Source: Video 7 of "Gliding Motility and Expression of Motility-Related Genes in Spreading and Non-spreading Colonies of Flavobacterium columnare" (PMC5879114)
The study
The authors compare three colony types (rhizoid, rough and soft) of the fish pathogen Flavobacterium columnare, strain B067, at low and high nutrient levels, by imaging the bacteria and measuring expression of genes linked to gliding motility and the type IX secretion system.

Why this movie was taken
It is one of a set filming the colony edge of each type at each nutrient level. Here it is the soft (S) type under 0.5xN Shieh agar, in which peptone and yeast extract are halved. A few microlitres of culture were placed between the chamber bottom and the agar layer and grown overnight at room temperature. Single greyscale view, laser scanning confocal microscope (488 nm laser, 60x water objective); no fluorescent marker is mentioned. Playback is sped up 4 times; frame interval not stated, no printed clock, and about half the frames are repeats. Scale bar 10 µm.

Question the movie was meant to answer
How are the cells at the colony edge arranged, and do they move, and if so how, at the low nutrient level?

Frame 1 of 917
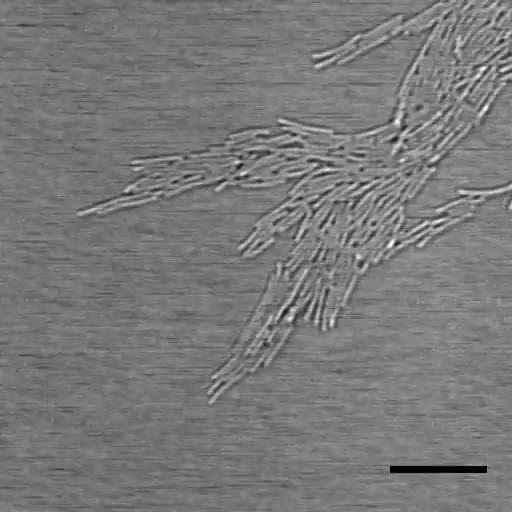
At the edge of this soft-type colony, *Flavobacterium columnare* has spread over the surface as rafts of cells lying side by side. The cells are slender rods, mostly about 3 to 6 µm long, held between the chamber bottom and the agar. They have no flagella. In the related *F. johnsoniae*, a proton-driven motor (GldL/GldM) moves adhesins such as SprB along the cell surface, and adhesins gripping the substrate pull the cell forward along its long axis [PMC8986121]. The type IX secretion system exports those adhesins, so secretion and gliding are linked. Soft colonies of this strain do spread on agar, which has been taken as a sign that their cells can glide [PMC4094633]; the experiment asks how the edge cells behave when peptone and yeast extract are halved.

The edge is now branched: a dense stem splits into several tongues, with rods aligned along each one and fanning out where the branches diverge. Some tips narrow to two or three cells, and no rod lies alone on the open surface, which suggests that cells keep contact with neighbours, probably through adhesion or a shared fluid film. Gliding in files could build this pattern, but so could growth, with dividing rods pushing their neighbours outward. A single frame cannot separate these; rods sliding past one another or reversing would favour gliding.

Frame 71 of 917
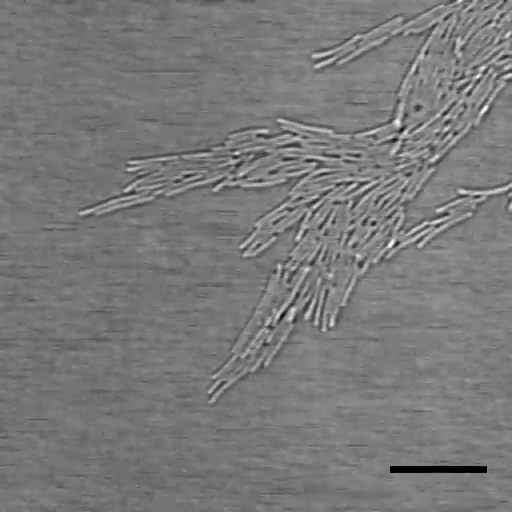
The soft-colony edge keeps its branched outline while rods of the upper tongue creep along their own axes. At the blunt shoulder behind the tip, two adjacent rods have each advanced gradually by about half a micrometre onto bare surface. In the narrow tip beside them the leading rod stays in place, but the second rod has slid forward about 0.2 µm along it. The tongue is therefore not being pushed outward as a block; rods are slipping relative to their neighbours. Behind the shoulder, the rods inside the tongue also shift tipward by roughly a quarter of a micrometre, while the fan and the thin files do not move.

That weakly favours gliding over growth. At ordinary playback rates this interval would be roughly ten seconds of real time, too short for elongation to add half a micrometre, though the frame interval is not given. Rods in *F. johnsoniae* glide at about 1.7 µm per second on glass [PMC8986121], so this motion is slow, possibly because side-to-side adhesion or the overlying agar restrains the cells. No reversal or detachment is visible.

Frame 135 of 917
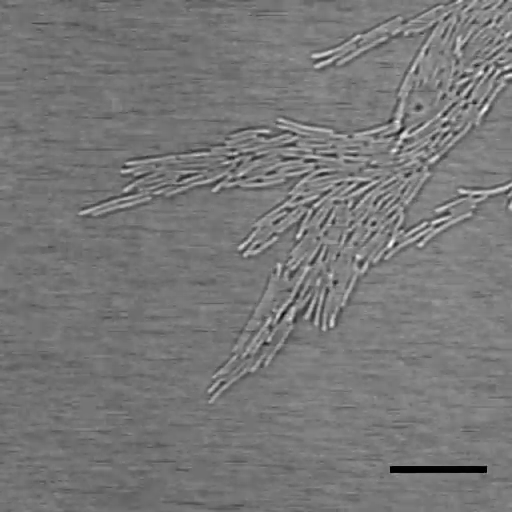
Rods of the soft-colony margin now move in both directions. In the upper tongue, the inner shoulder rod has gained about 0.7 µm and the outermost one about 0.3 µm, so the inner rod now leads. In the narrow tip the leading rod holds still while the second slides another 0.3 µm along it. Where the fan meets the stem, a marginal rod has slid outward by about 0.7 µm along its axis, opening a space behind its rear pole. The outer rod of the short middle tongue has instead begun to draw back by about 0.2 µm, while the lower tongue and the splayed rods near its base hold still.

Neighbouring rods that move at different speeds, and one that moves inward, are hard to explain by growth pushing everything outward. They fit slow gliding along the cell axis, though motile rods farther back could also push or drag their neighbours. If playback is at an ordinary rate, even a file of several growing cells would probably lengthen too slowly to account for this. No edge rod leaves the raft.

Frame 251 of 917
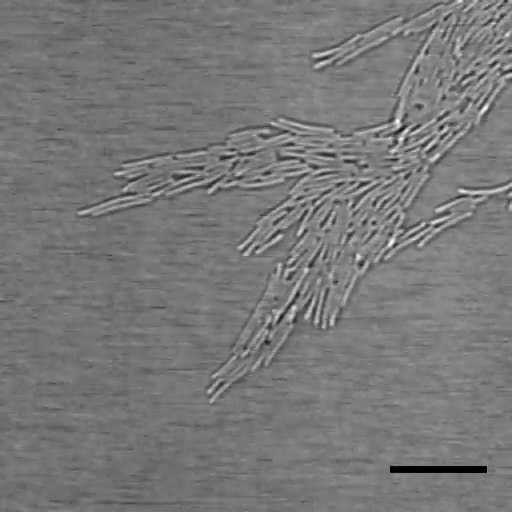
The outer rod of the middle tongue withdraws into the soft-colony raft while rods of the upper tongue creep outward. That rod has slid backward along its axis by about 0.6 µm, so its front pole no longer reaches the tip and a gap opens beside it; its immediate neighbours stay put. In the upper tongue, the inner shoulder rod gains about 0.7 µm, nearly all of it early in the interval before it pauses, and now projects well past the outermost rod, which gains about 0.3 µm. The rod on the tongue's opposite margin slides outward by nearly half a micrometre.

A rod sliding inward while its neighbours hold is not what outward growth pressure would produce, so this favours gliding by individual cells, though drag by neighbours deeper in the raft remains possible. The rods filling the upper tongue also continue to shift tipward, by about 0.4 µm, and gaps open and close among them as they pass. Both rods of the narrow tip, the lower tongue and the thin files stay put; one splayed rod has drawn back by about 0.2 µm, close to the limit of certainty. No rod leaves the raft.

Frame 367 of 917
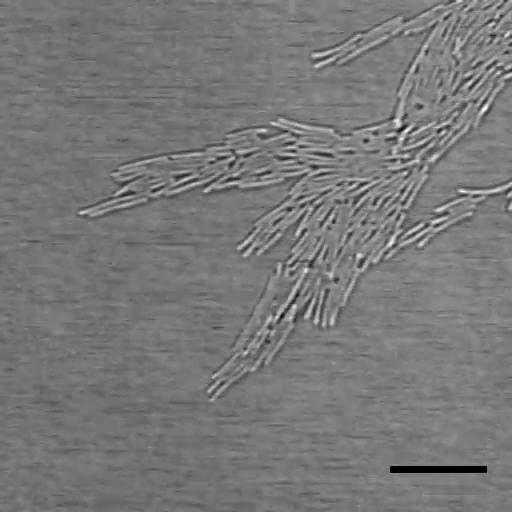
The upper tongue is still advancing, but different rods now do the work. The rod leading the shoulder has paused, gaining only about 0.2 µm, while a rod just behind it gains roughly 0.8 µm and emerges under its pole, and the outermost rod gains about half a micrometre. The rod in the notch beside the narrow tip also slides forward by about 0.8 µm, the tip's second rod gains 0.4 µm past its stationary leading neighbour, and a rod on the opposite margin slides outward by about 0.4 µm.

Advance thus comes in steps, with each rod moving and pausing on its own schedule, as expected if each has its own drive and a varying grip on its neighbours; pushing from rods behind could add to it. The outer rod of the middle tongue has stopped withdrawing and starts to edge forward again, by little more than 0.1 µm. Where the fan meets the stem, the marginal rod reaches its farthest outward position, more than 1 µm from where it began, and stays near it. One splayed rod draws back slightly more. The lower tongue and thin files hold their outlines.

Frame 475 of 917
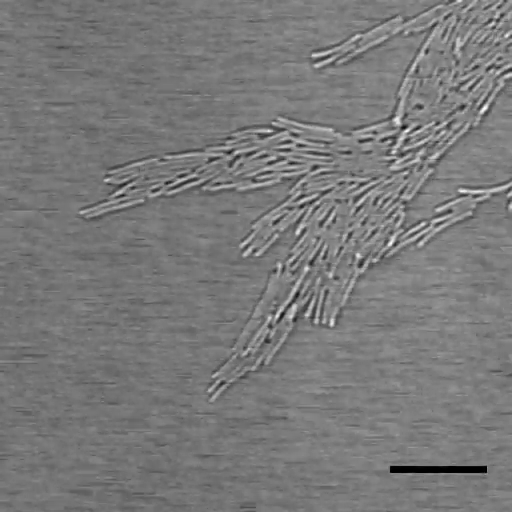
Rods at the margin of this soft colony visibly reverse while the upper tongue advances. Where the fan meets the stem, the marginal rod that had slid outward now slides back along the same axis, by about 0.9 µm. In the splayed group, one rod draws back another third of a micrometre, so its pole now lies about 0.7 µm behind where it started, while the rods on either side have not moved. The outer rod of the middle tongue does the opposite, creeping outward by about a quarter of a micrometre after its earlier withdrawal. Back-and-forth motion of single rods between still neighbours fits gliding and does not fit steady outward growth, although elastic recoil or dragging by neighbours could contribute.

At the upper tongue's shoulder, the leading rod resumes and gains about 1.1 µm and the outermost rod about 0.9 µm, so the two move together but keep their stagger. The narrow tip's leading rod stays put and its second rod gains another 0.4 µm along it. Rods inside the tongue shift tipward by a few tenths of a micrometre, and gaps open where it joins the stem. No cell leaves the raft.

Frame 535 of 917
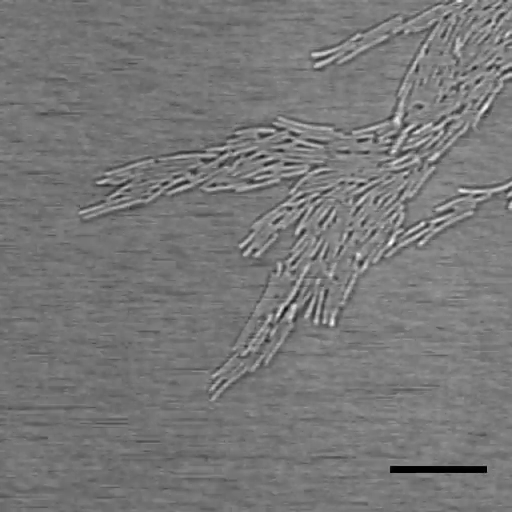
The two rods at the upper tongue's shoulder glide on side by side, the leader gaining about 0.7 µm and the outermost about 0.6 µm. They do this in little more than half the previous interval's length, so both have sped up slightly, though they remain far slower than free gliding in *F. johnsoniae*. Matching speeds suggest that adjacent rods are at present gripping each other or being carried along together; pushing from rods behind could also do this. The notch rod slides forward by about half a micrometre, almost to the narrow tip, whose leading rod stays put while its second rod gains another 0.2 µm.

Where the fan meets the stem, the marginal rod finishes its return to about where it began the movie, so its excursion outward and back is complete. The withdrawn splayed rod waits in its drawn-back position. At the lower tongue's tip, one of the two leading rods draws back by about a quarter of a micrometre while the other holds. The middle tongue hardly changes, and no rod leaves the raft.

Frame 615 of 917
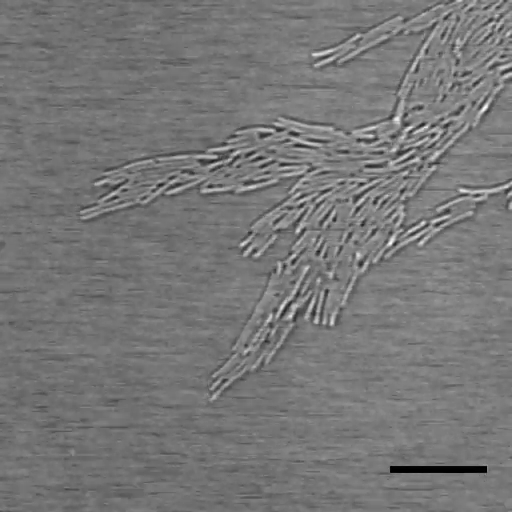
The front of the soft colony's upper tongue slows while rods begin to leave its base. At the shoulder the leading rod gains only about a quarter of a micrometre and the outermost rod stops. Just inside them, the rod in the notch slides forward by about half a micrometre until its pole reaches the narrow tip. The tip's leading rod holds or slips back by a tenth of a micrometre, while its second rod gains about 0.3 µm and nearly draws level with it. Activity thus passes from one neighbour to another, as expected if each rod has its own drive but a varying grip on adjacent cells.

Where this tongue joins the stem, a long gap opens and lengthens because its tipward end moves away, so a rod there is probably sliding off the stem into the tongue. Its pole travels more than a micrometre, faster than the front. A rod leaving a gap behind it is not what growth pressure from the stem would produce. The splayed rod stays drawn back, the middle and lower tongues change little, and no rod leaves the raft.

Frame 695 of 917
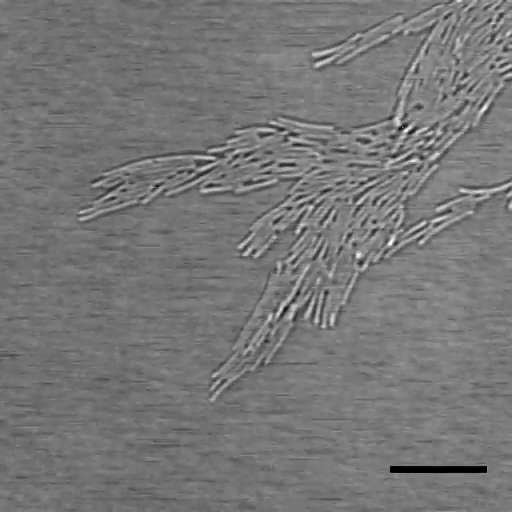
The soft colony's upper tongue streams outward from within. Near the stem, the rod that left a long gap behind it slides tipward by about 1.6 µm, several times farther than the front in the same interval, and following cells then fill the gap. A wedge-shaped gap also persists behind the file at the outer shoulder. At the front, the leading shoulder rod gains about 0.3 µm and the outermost about 0.2 µm. In the narrow tip the leading rod edges forward by about 0.2 µm, roughly recovering a slight earlier slip, while the second rod gains 0.4 µm and draws level with it.

The splayed rod that had drawn back now reverses and slides outward by about 0.4 µm, while the splayed rods beside it do not move. One rod at the middle tongue's tip advances by about a quarter of a micrometre. The lower tongue and thin files hold still, so this is real movement rather than drift. A single rod going out, in and out again between still neighbours is hard to explain by collective pressure and fits gliding by individual cells. No rod leaves the raft.

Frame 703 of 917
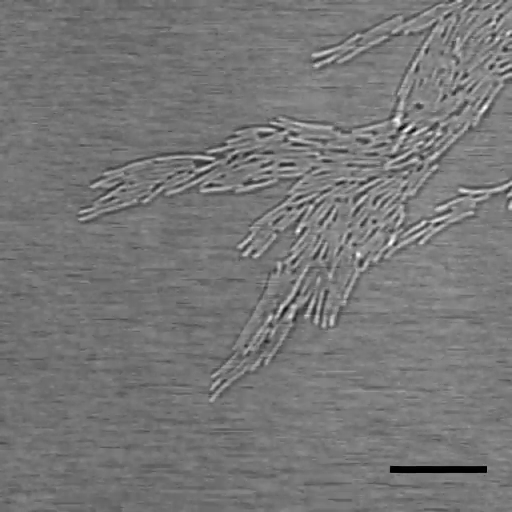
The soft-colony raft does not visibly rearrange over this much shorter interval. The upper tongue's shoulder and narrow tip, the middle and lower tongues, the splayed rods and the thin files all hold their places, and the slight differences at rod poles and in gaps near the stem are no larger than flicker between neighbouring frames.

This pause does not mean that motility has stopped. At the creep rates seen earlier, even the fastest shoulder rod should move only about a tenth of a micrometre in this time, too little to detect. It does exclude a sudden burst among the edge rods that can be followed. If playback is at an ordinary rate, roughly one second of real time passed, long enough for a freely gliding *F. johnsoniae* cell to cover about a micrometre. Their motion therefore remains slow, probably because of weak drive, adhesion to neighbours or agar confinement, which this movie cannot separate.

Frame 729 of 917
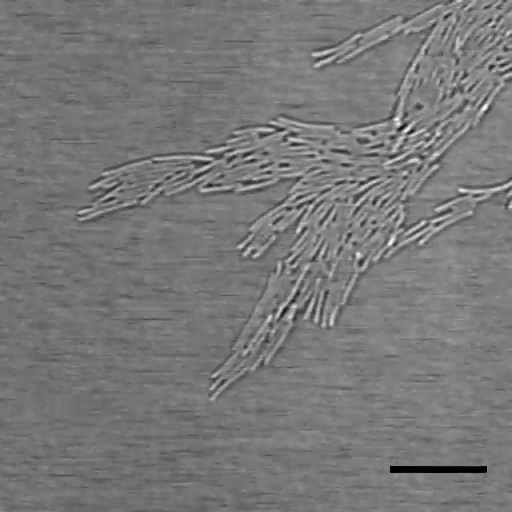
The rod leading the upper tongue's shoulder picks up speed again, gaining about 0.3 µm in a short interval, while the outermost rod beside it gains only about 0.1 µm. The leader's pole bends toward the narrow tip as it goes. Both tip rods hold still, now level with each other. The shoulder rods therefore keep different speeds although they touch, so their side-to-side adhesion must allow slip.

Behind them, the rods inside the tongue continue to shift tipward by about 0.2 µm, and the gap left by the rod that slid off the stem moves with them, so the loosening there reflects rods passing along the tongue rather than shuffling in place. The splayed rod that had just moved outward stops and may be slipping back by about 0.1 µm. The middle and lower tongues and the thin files hold their positions. Weak gliding of individual rods still fits best; pushing by cells within the tongue is not excluded, and no rod leaves the raft.

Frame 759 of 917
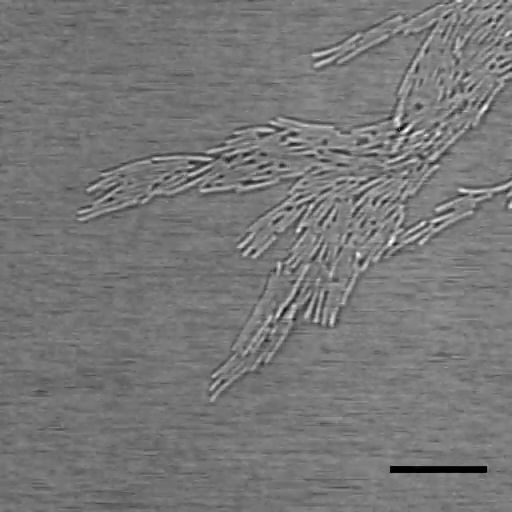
The upper tongue of the soft colony continues its local advance while a splayed rod turns back again. The leading shoulder rod gains about 0.3 µm along its own axis, and the outermost rod behind it about 0.1 µm. Both rods of the narrow tip hold still. The splayed rod that had moved outward earlier slides inward by about 0.2 µm, and the rods on either side of it stay fixed, so it has changed direction for the second time. Repeated reversal of one cell among still neighbours suggests an active drive that switches direction, although elastic pull from cells behind it remains possible.

In the broad part of the tongue and near the stem, gaps travel tipward as rods move through, by roughly 0.1 to 0.3 µm. The middle and lower tongues hold their positions. Weak motility within a cohesive raft still fits best, and no rod escapes from it.

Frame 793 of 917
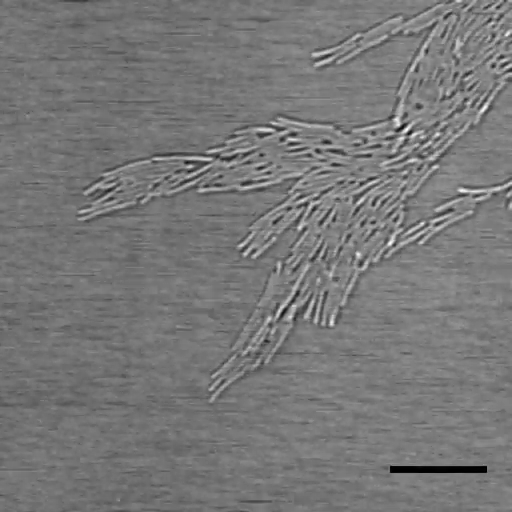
The rod leading the upper tongue's shoulder speeds up, gaining about half a micrometre along its own axis, while the outermost rod next to it does not move measurably. Its pole now extends about 2 µm beyond that neighbour and bends toward the narrow tip, whose rods stay still. The rod on the tongue's opposite margin may have slid outward by about 0.2 µm, close to the detection limit.

Behind these rods, gaps inside the tongue and near the stem have moved tipward by a few tenths of a micrometre, so cells there are still passing along it. The splayed rod that turned back waits in its withdrawn position, and the middle and lower tongues and the thin files hold their tips. An advance confined to one rod, next to a stationary neighbour, fits weak gliding better than uniform growth pressure, but a push from directly behind that rod is not excluded. No rod leaves the raft.

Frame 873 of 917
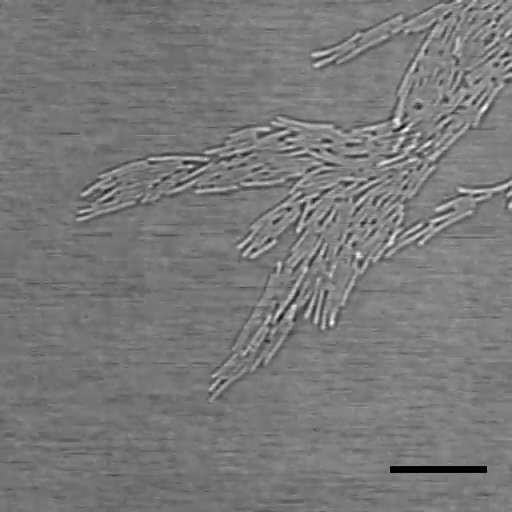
The splayed rod that had drawn back reverses once more and slides outward by about 0.4 to 0.5 µm, so its pole, nearly level with that of the outermost splayed rod beside it, now projects beyond it. The rods on either side stay put. This is its second return, so it moves back and forth along its axis between still neighbours. That argues against the group being pushed out as a block and fits gliding by individual rods, although recoil or a push from directly behind that one cell is not excluded.

In the upper tongue, the leading shoulder rod and the outermost rod each gain about 0.4 µm, and the second rod of the narrow tip about 0.2 µm, while the tip's leading rod holds. This interval is more than twice as long as the last, so the leader has slowed while the outermost rod has started again. Rods inside the tongue shift tipward by about 0.4 µm, and a bright rod at the stem slides farther into it. The lower tongue's tip and the thin files hold, and no rod leaves the raft.

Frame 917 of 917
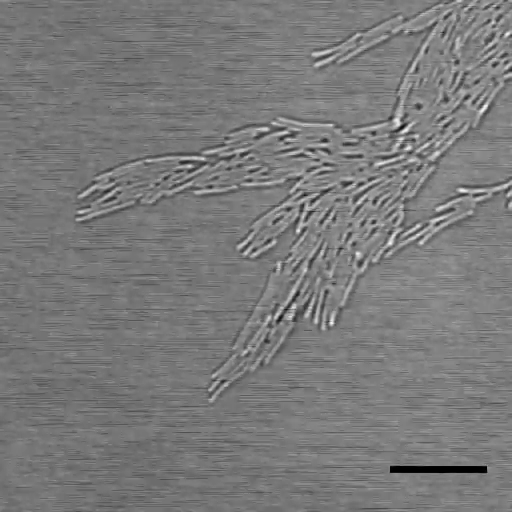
The shoulder of the soft colony's upper tongue is still creeping at the end of the movie. Its leading rod gains about 0.3 µm and the outermost rod about half a micrometre in roughly half the previous interval's length, so their slowing was temporary, while both rods of the narrow tip stay put. The splayed rod edges outward by about another 0.1 µm. The middle and lower tongues and the thin files hold. Line noise in the last frame makes small changes in the gaps unreliable.

Added up over the movie, the leading shoulder rod has advanced about 6.5 µm, more than a cell length, and has slid about 2 µm past the outermost rod beside it; the tip's second rod has moved about 2.5 µm past a leader that ended where it began. At low nutrient, then, these edge cells form cohesive, aligned rafts in which rods stream slowly along one tongue while a few marginal rods move back and forth. Weak gliding explains this best, but local pushing from behind is not excluded, and the movie cannot show whether adhesin export or motor drive is limiting.

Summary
Soft-colony *F. columnare* rods form aligned, cohesive rafts between glass and agar. In the related *F. johnsoniae*, a proton-driven motor moves surface adhesins that the type IX secretion system exports, pulling each rod along its axis [PMC8986121]. Here the motion looks like a weak form of that gliding, held back by neighbours, surface or agar.

The branched outline persists from frame 1 to 917. The main event is a slow stream of rods along the upper tongue, from the stem toward its shoulder. The leading shoulder rod gains about 2 µm by frame 367, another 2 µm by 615 and another 2 µm by the end, about 6.5 µm in total, in steps separated by pauses. The outermost rod beside it gains only about 4 µm. In the narrow tip the leading rod ends where it began, while the second slides about 2.5 µm along it. Near the stem, a rod leaves a gap behind it and moves several micrometres into the tongue after about frame 535. At the margins of the fan and the middle tongue, single rods reverse. The thin files and the lower tongue's tip barely move. Real time is uncertain; at ordinary playback the movie would span roughly two minutes, too short for elongation of a few cells to explain the advance.

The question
The movie answers this partly. Arrangement is clear: at low nutrient, edge cells lie side by side in branching tongues and narrow files, with no lone rods outside (frames 1 and 917). Movement is also clear but slow and local: compare the upper tongue's shoulder in frames 1, 367, 615, 759 and 917. Rods slide along their long axes past neighbours, and some turn back, but all stay in the raft. In the companion movie of soft cells at high nutrient (Supplementary Video 8), the rods in view hardly move over the same number of frames, but one field of each cannot establish a nutrient effect.

How the rods are driven is less certain. Slip between neighbours, gaps left behind advancing rods and reversals favour weak gliding over growth, but pushing or dragging by other cells is not excluded. Without a stated frame interval or gene data, this movie cannot give an absolute speed or a secretion defect.

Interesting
1. The leading shoulder rod curves toward the narrow tip as it advances, reaching its level by frame 917. Adhesion or a shared fluid film may steer it toward neighbours. The turning is clear, its cause a guess. Tracking cell axes while varying agar wetness, or in adhesin mutants, would test it.

2. Files only two or three cells wide stay still throughout, while the broader upper tongue streams. Cells may move better in larger groups, or these files may be more firmly attached. Their stillness is clear, but the link to width is weak because the lower tongue is also quiet. Measuring many tongues, with motor inhibition by a proton uncoupler such as CCCP, which stops gliding in *F. johnsoniae* [PMC8986121], would help.

3. Single rods go back and forth. One splayed rod draws back about 0.7 µm by frame 475, moves out by 695, in again by 759 and out again by 873, between neighbours that do not move. A rod where the fan meets the stem slides out by more than 1 µm around frames 71 to 340 and returns by 535, and the middle tongue's outer rod withdraws nearly 1 µm by 251, then slowly returns. The reversals are clear; whether the motor switches direction or neighbours pull the rods back is not. Faster imaging with labelled single cells, alongside non-gliding mutants, could separate these.

